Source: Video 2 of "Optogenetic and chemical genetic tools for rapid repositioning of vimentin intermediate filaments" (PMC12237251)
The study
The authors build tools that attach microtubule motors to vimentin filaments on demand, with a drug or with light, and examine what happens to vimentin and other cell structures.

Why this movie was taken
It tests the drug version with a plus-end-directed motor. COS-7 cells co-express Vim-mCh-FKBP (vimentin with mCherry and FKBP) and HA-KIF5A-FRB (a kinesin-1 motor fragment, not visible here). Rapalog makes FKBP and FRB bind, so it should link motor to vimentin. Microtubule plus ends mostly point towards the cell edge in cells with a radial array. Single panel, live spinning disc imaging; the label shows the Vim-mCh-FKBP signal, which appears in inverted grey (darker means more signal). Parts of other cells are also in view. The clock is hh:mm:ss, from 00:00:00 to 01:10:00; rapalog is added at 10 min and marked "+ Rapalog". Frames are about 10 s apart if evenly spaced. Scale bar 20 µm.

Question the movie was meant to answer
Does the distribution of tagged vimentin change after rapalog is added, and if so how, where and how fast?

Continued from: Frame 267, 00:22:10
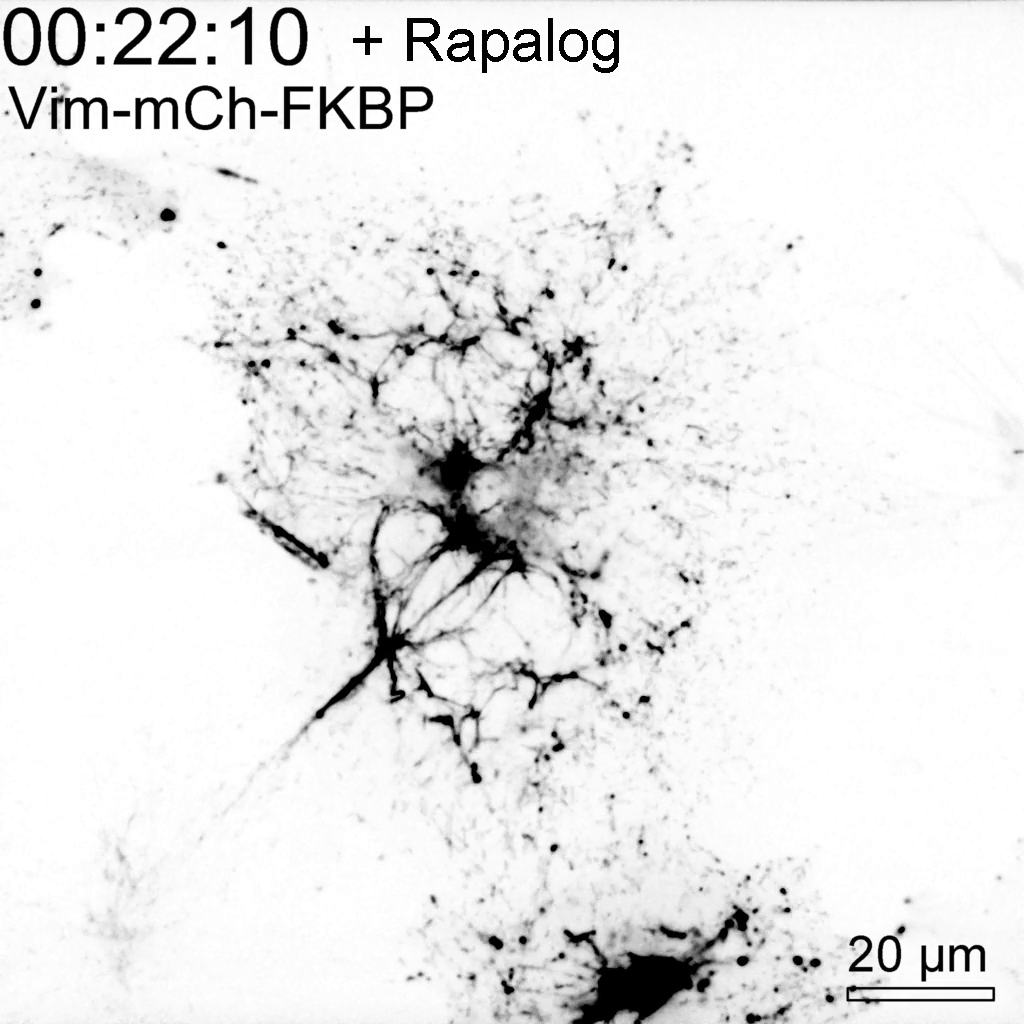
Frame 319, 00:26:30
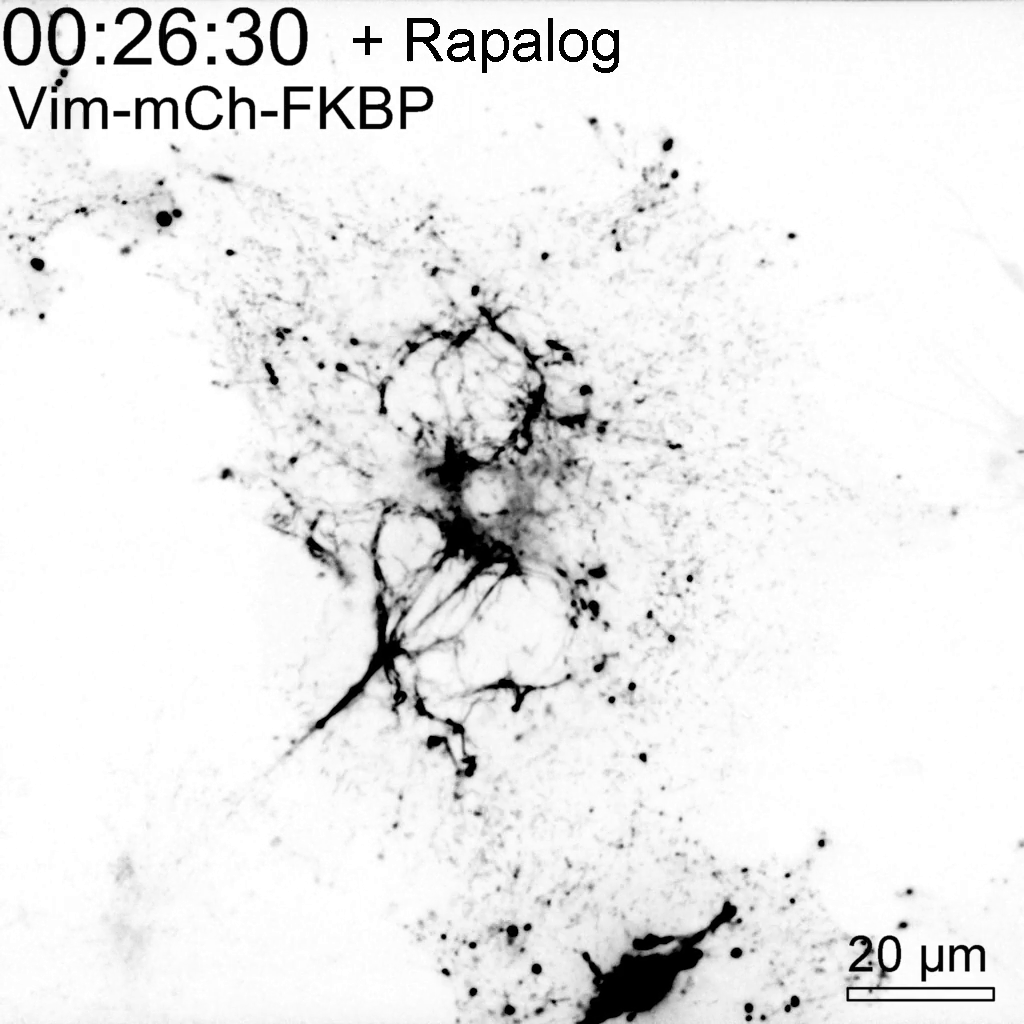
The vimentin network is losing its outer meshwork first, leaving sparse, compact aggregates there, while much of the finer material nearer the core remains. Between the core and the side margin, the radial filaments thin out, mostly after 24:20, and the fine branches of the upper arches disappear. Denser dots build up in the far outer extension, about 45-50 µm from the core, and one reaches the opposite side apex more than 60 µm out. Faint specks now also occupy that formerly vimentin-poor cytoplasm. This fits plus-end transport of freed vimentin.

The compacted side bundle, straight until 24:20, shortens and frays into loose wavy strands. Motor pulling may have broken its anchorage, though a change in the margin itself could also release it. The thin outer part of the tapering process fades, while its thick base and the node hold.

The juxtanuclear clumps look slightly smaller, a first hint of central loss. The remaining upper bundles form a ring about 20 µm across, and the node's bundles arch around a second vimentin-poor space on the other side of the hazy centre. Either could be a cage around a nucleus; without a DNA label this is a guess.

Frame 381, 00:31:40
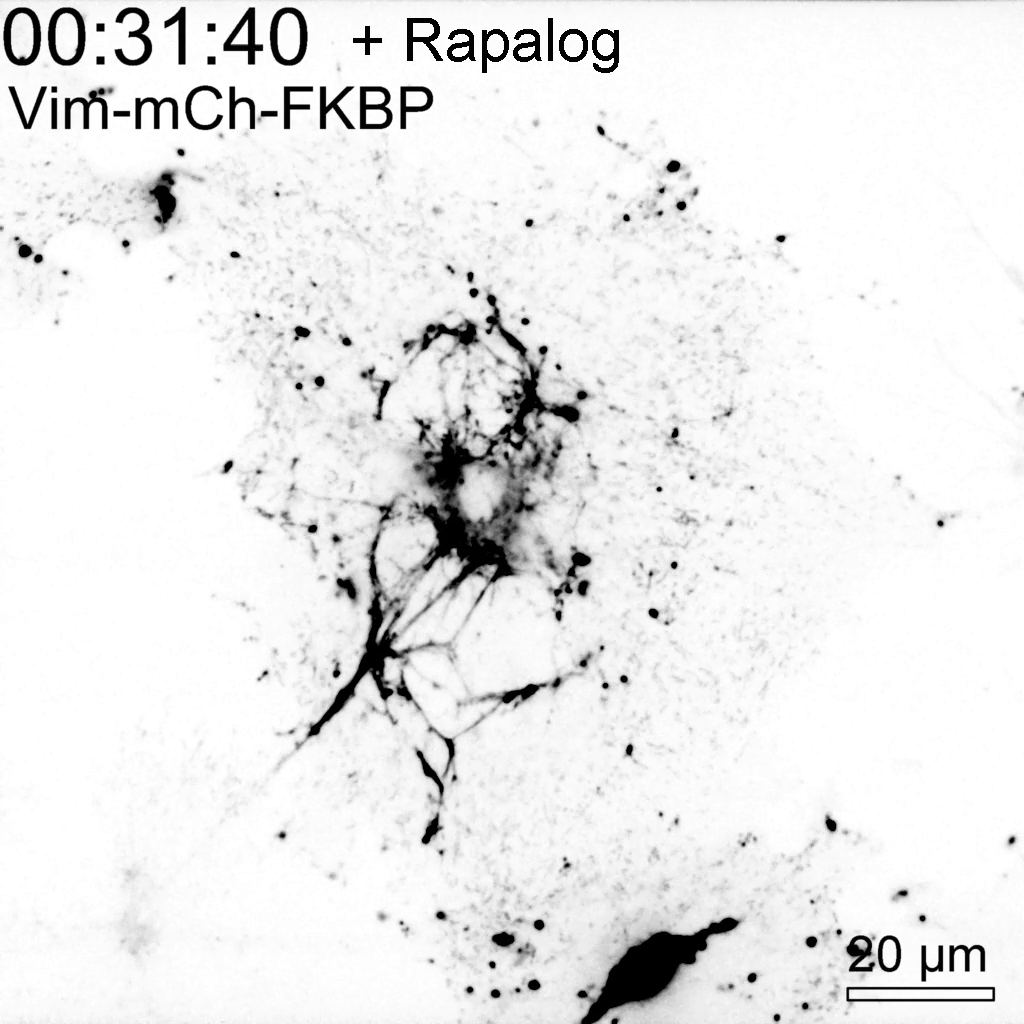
Recruited kinesin-1 is probably now deforming vimentin that stays attached to the core, as well as carrying loose fragments outward. Toward the side apex, the share of vimentin lying more than 40 µm from the core rises from about 18% to 24%, while the zone 10-25 µm out falls from about half to 38%. Vimentin is therefore moving toward the outer cytoplasm, not only condensing in place.

The lower bundle chain, still tethered to the node, straightens and its tip moves outward about 10 µm, with a faster step at the end. The neighbouring bundle draws out into a longer, straighter strand. Averaging roughly 2 µm/min, the tip moves far slower than kinesin-1 carrying free cargo, as expected if elastic, crosslinked filaments load the motors.

The upper ring opens as its bundles separate, and a dense, outward-pointing clump forms on its flank. The frayed side bundle shrinks to a compact remnant. Between the juxtanuclear clumps, the vimentin-poor gap widens and the haze beside it becomes patchy, a modest central loss, though the clumps hold.

The neighbour's mass pulls in its branches and becomes a smooth spindle, while dots in the third cell merge into a larger aggregate. Motor-bearing vimentin therefore compacts as well as moves outward, perhaps because entanglement prevents dispersal.

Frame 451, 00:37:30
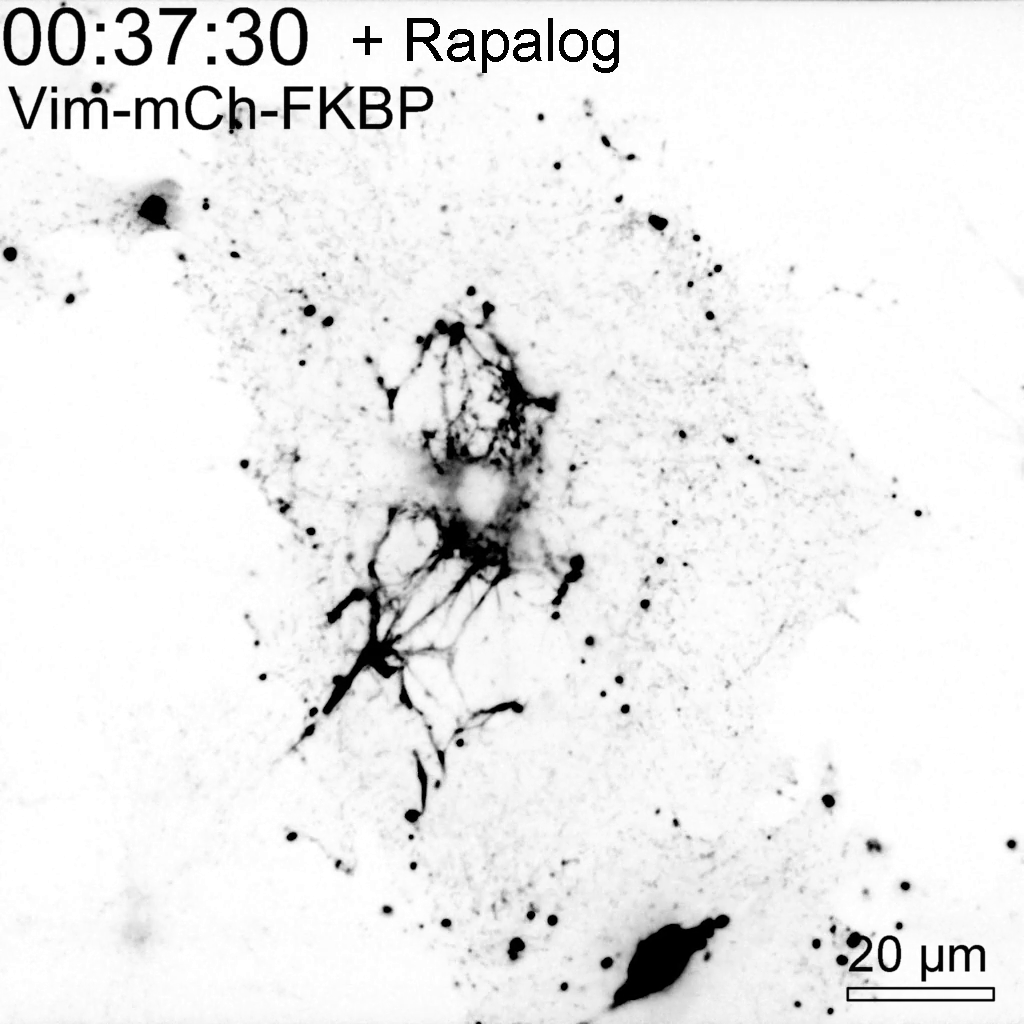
The anchored vimentin core now begins to give way, probably because sustained kinesin-1 pulling is breaking its crosslinks. The upper juxtanuclear clump, which held until now, pales and frays, mostly by 34:40, leaving fine strands and haze. The lower clump beside it stays dense and sharp, so a focus change alone is unlikely.

The bundle stretched from the lower chain thins and loses its outer end. Its stump ends about 14 µm short of the old tip and is thicker and curved, with separate dots beyond, which fits a loaded strand snapping and recoiling. The tapering process likewise shortens and beads at its end. The compact remnant of the side bundle elongates from about 32:20 and joins the node's long bundle as a hook, so contacts also form.

Toward the side apex, freed vimentin keeps shifting outward as a population: the share beyond 40 µm rises from about 24% to 32%, and bright dots there double from about 9 to 18. Individual aggregates do not all follow. A large one near the upper margin moves about 7 µm inward, mostly after 35:40, and dots at both side margins also shift inward. The cell edge may be retracting and carrying them, although minus-end transport is possible. The third cell's aggregate rounds up further.

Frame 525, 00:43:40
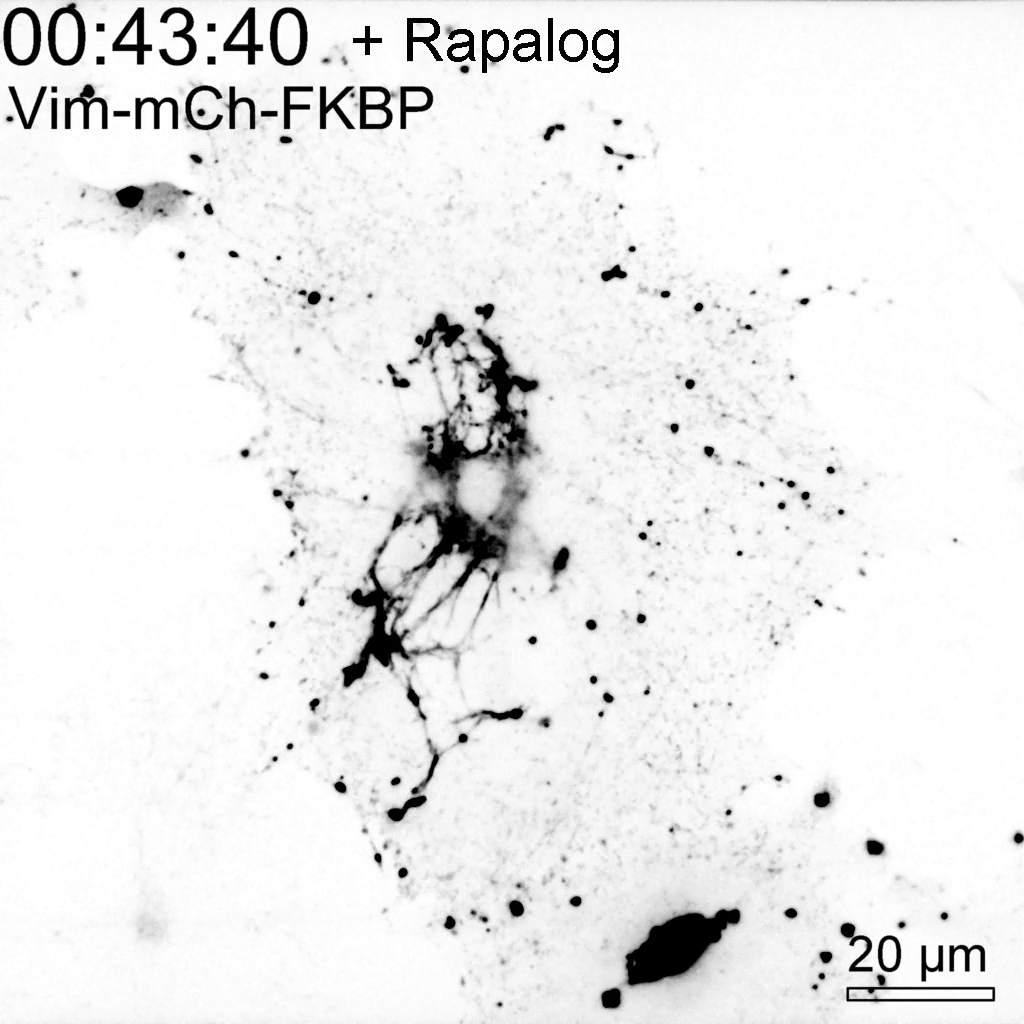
Vimentin is now breaking, shortening and compacting near the core, while the outer cytoplasm still gains. The tapering process on the node loses its thin tip to separate dots, and its thick stump draws back about 5-6 µm, while the hook beside it shortens into a knob. This fits tethered bundles recoiling after their outer attachments fail. On the opposite flank of the core, a string of clumps condenses into one body, and the neighbour's tapering tail becomes a separate round clump.

Toward the side apex, the share of vimentin beyond 40 µm rises from about 32% to 38% and bright dots there from about 18 to 29, as the zone 10-25 µm out keeps emptying. Released material therefore still ends up farther from the core, even though many aggregates already at the edge travel inward.

The core itself proves sturdy: strands at the frayed upper juxtanuclear clump recondense gradually, while the lower clump and the bundles to the node persist. The upper ring's flank also thickens as its side arm shortens and breaks up.

The large upper aggregate travels steadily another 9 µm toward the centre, and several dots near the side apex drift in together, the outermost by about 10 µm. Such parallel motion suggests cell-edge retraction or retrograde actin flow, possibly moving their microtubules too; simple plus-end transport cannot explain it if tracks remain radial.

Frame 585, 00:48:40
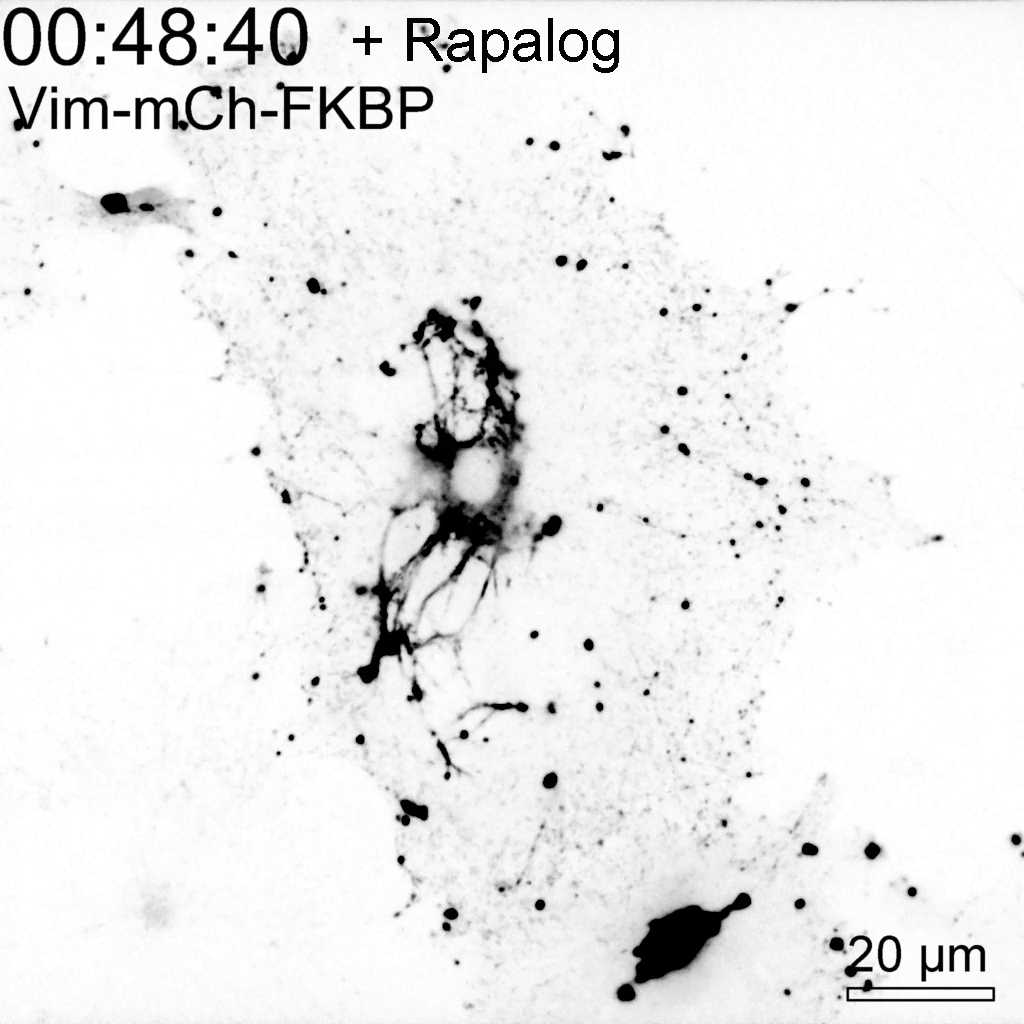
The lower bundle chain now loses its tip, as expected if pulling breaks the weakest links between core and periphery. Its end aggregate separates within the first 50 s and stays near the margin, while the freed end shortens and draws back a few micrometres toward the node. The strand above it thins to a trace. The node's knob rounds up, and the upper ring's side arms shorten, so broken bundles probably recoil and compact.

The lower juxtanuclear clump and the bundles to the node hold, and the upper clump condenses further, which again argues against progressive loss of the core. The condensed body on the core's flank opposite the knob moves about 5 µm and rounds up beside the core.

Freed aggregates move in different directions. In the lower lobe a large dot travels about 18 µm inward, fastest at first, and can be followed throughout as one object. The upper aggregate turns mainly sideways and resolves into two bodies. Such unequal motion fits uniform edge retraction poorly; dynein, flow or non-radial microtubules could contribute.

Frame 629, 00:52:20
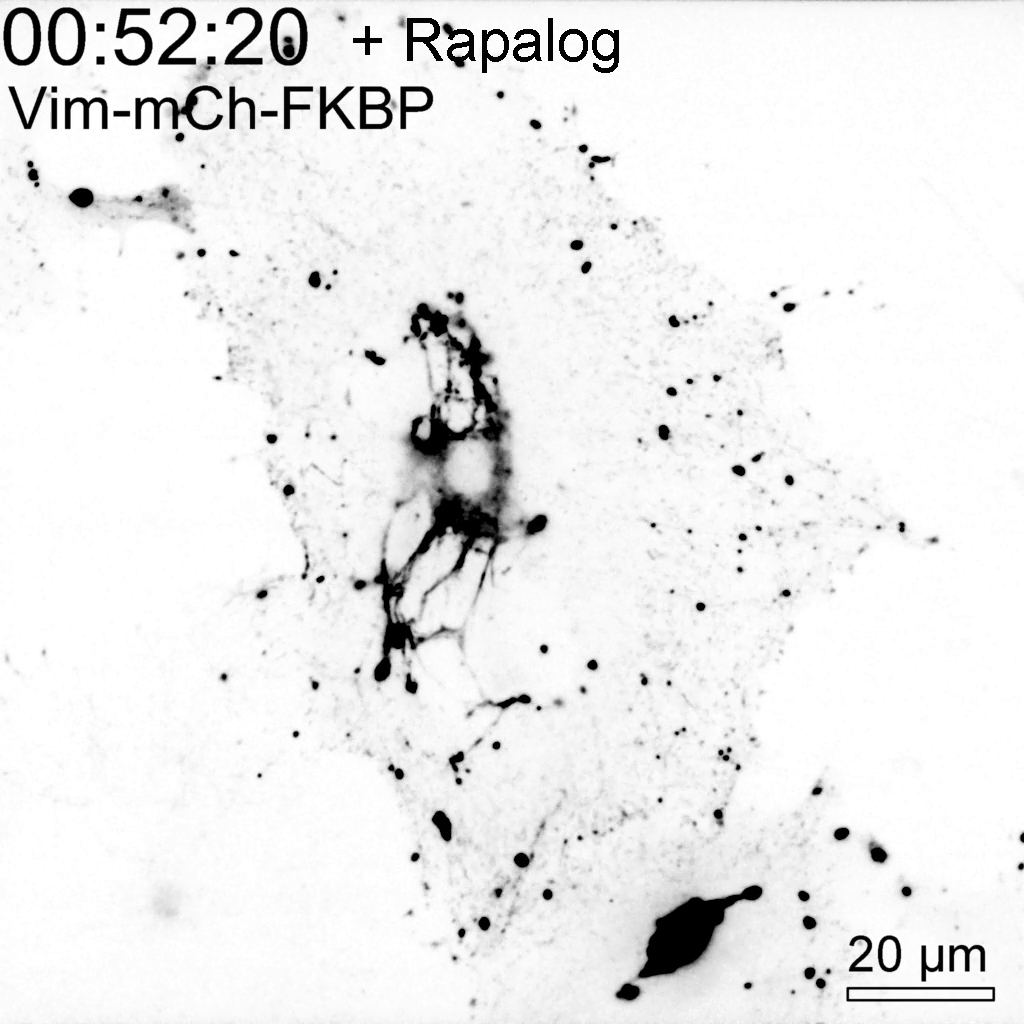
Vimentin continues to sort into compact bodies rather than flow outward. In the outer cytoplasm toward the side apex, two neighbouring aggregates close in and join by about 51:00, but one lobe pulls out and detaches again at about 52:10. A second nearby group condenses into one body and stays together. Chance encounters or shared tracks could bring aggregates together; filament entanglement probably makes some stick, while opposing pulls can still part a recent contact.

The large lower-lobe dot that earlier ran inward now travels back outward, about 11-12 µm at roughly 3 µm/min. This reversal fits better with competing motors or mixed track polarity than with steady retraction or retrograde flow, and shows that its inward run was not permanent.

In the core, the node's broken ends round into two knobs on thinner stalks, consistent with recoil. The loose fragment in the lower chain swings into line with the remaining bundle and appears to join it. The upper ring narrows and loses fine internal strands, while its lower flank pales. Both juxtanuclear clumps and the node's bundles persist, so the core is thinning but still not dispersing.

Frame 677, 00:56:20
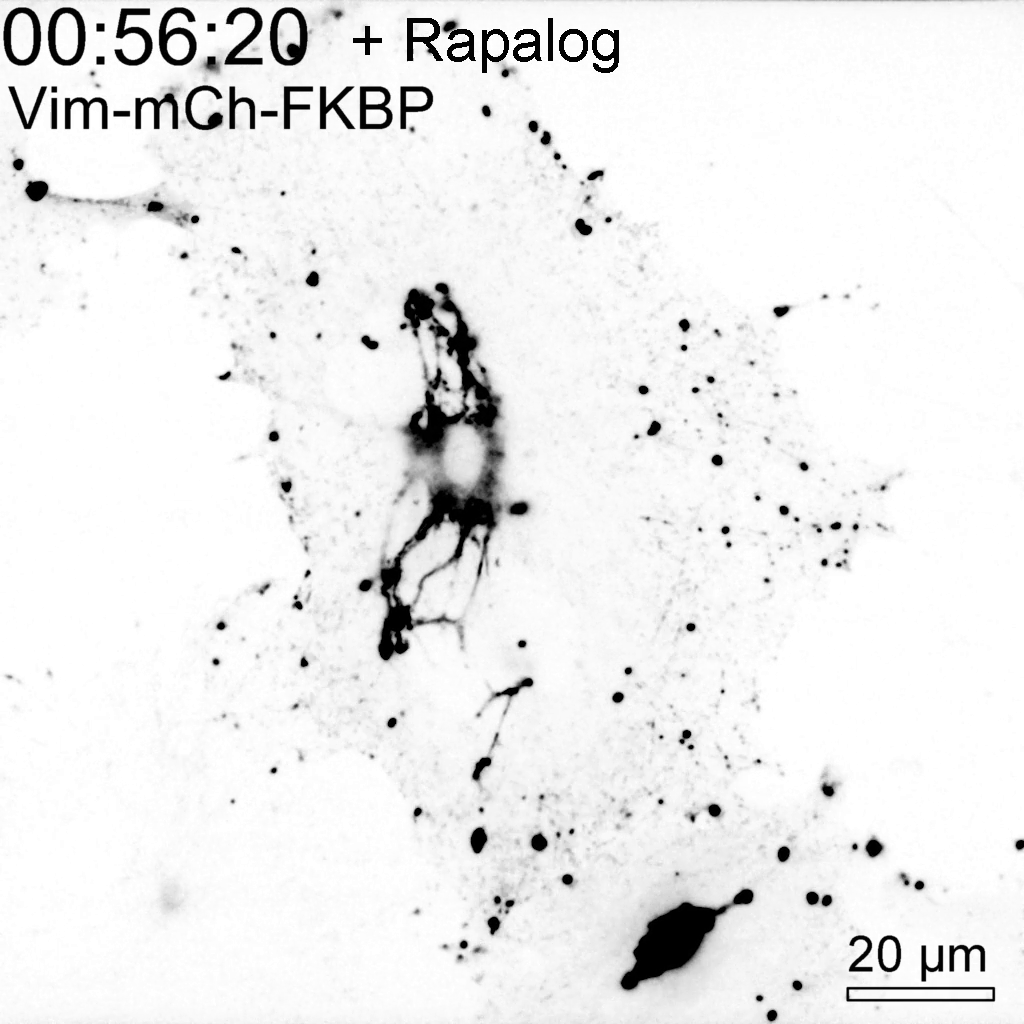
The vimentin core is now tightening as its last peripheral links fail. The node's two knobs draw back into it by about 2-3 µm, mostly after 53:40, and the node itself moves slightly closer to the lower juxtanuclear clump. The strand tethering the lower chain to the node fades to a barely visible trace, and the chain steepens while its outer end becomes a compact body. Elastic recoil after motor-loaded links break probably explains this better than fresh kinesin pulling on the core.

Detached aggregates keep moving in different directions. Near the core, one dot travels outward about 5-6 µm while its neighbour drifts inward. The large lower-lobe aggregate slides steadily 5 µm away from its margin, and two upper aggregates join into a bilobed body. In the thin process near the third cell, the terminal aggregate advances about 6 µm as the process lengthens, so plus-end transport or extension of the process could carry it.

Both juxtanuclear clumps and the main bundles persist, so clearance remains incomplete.

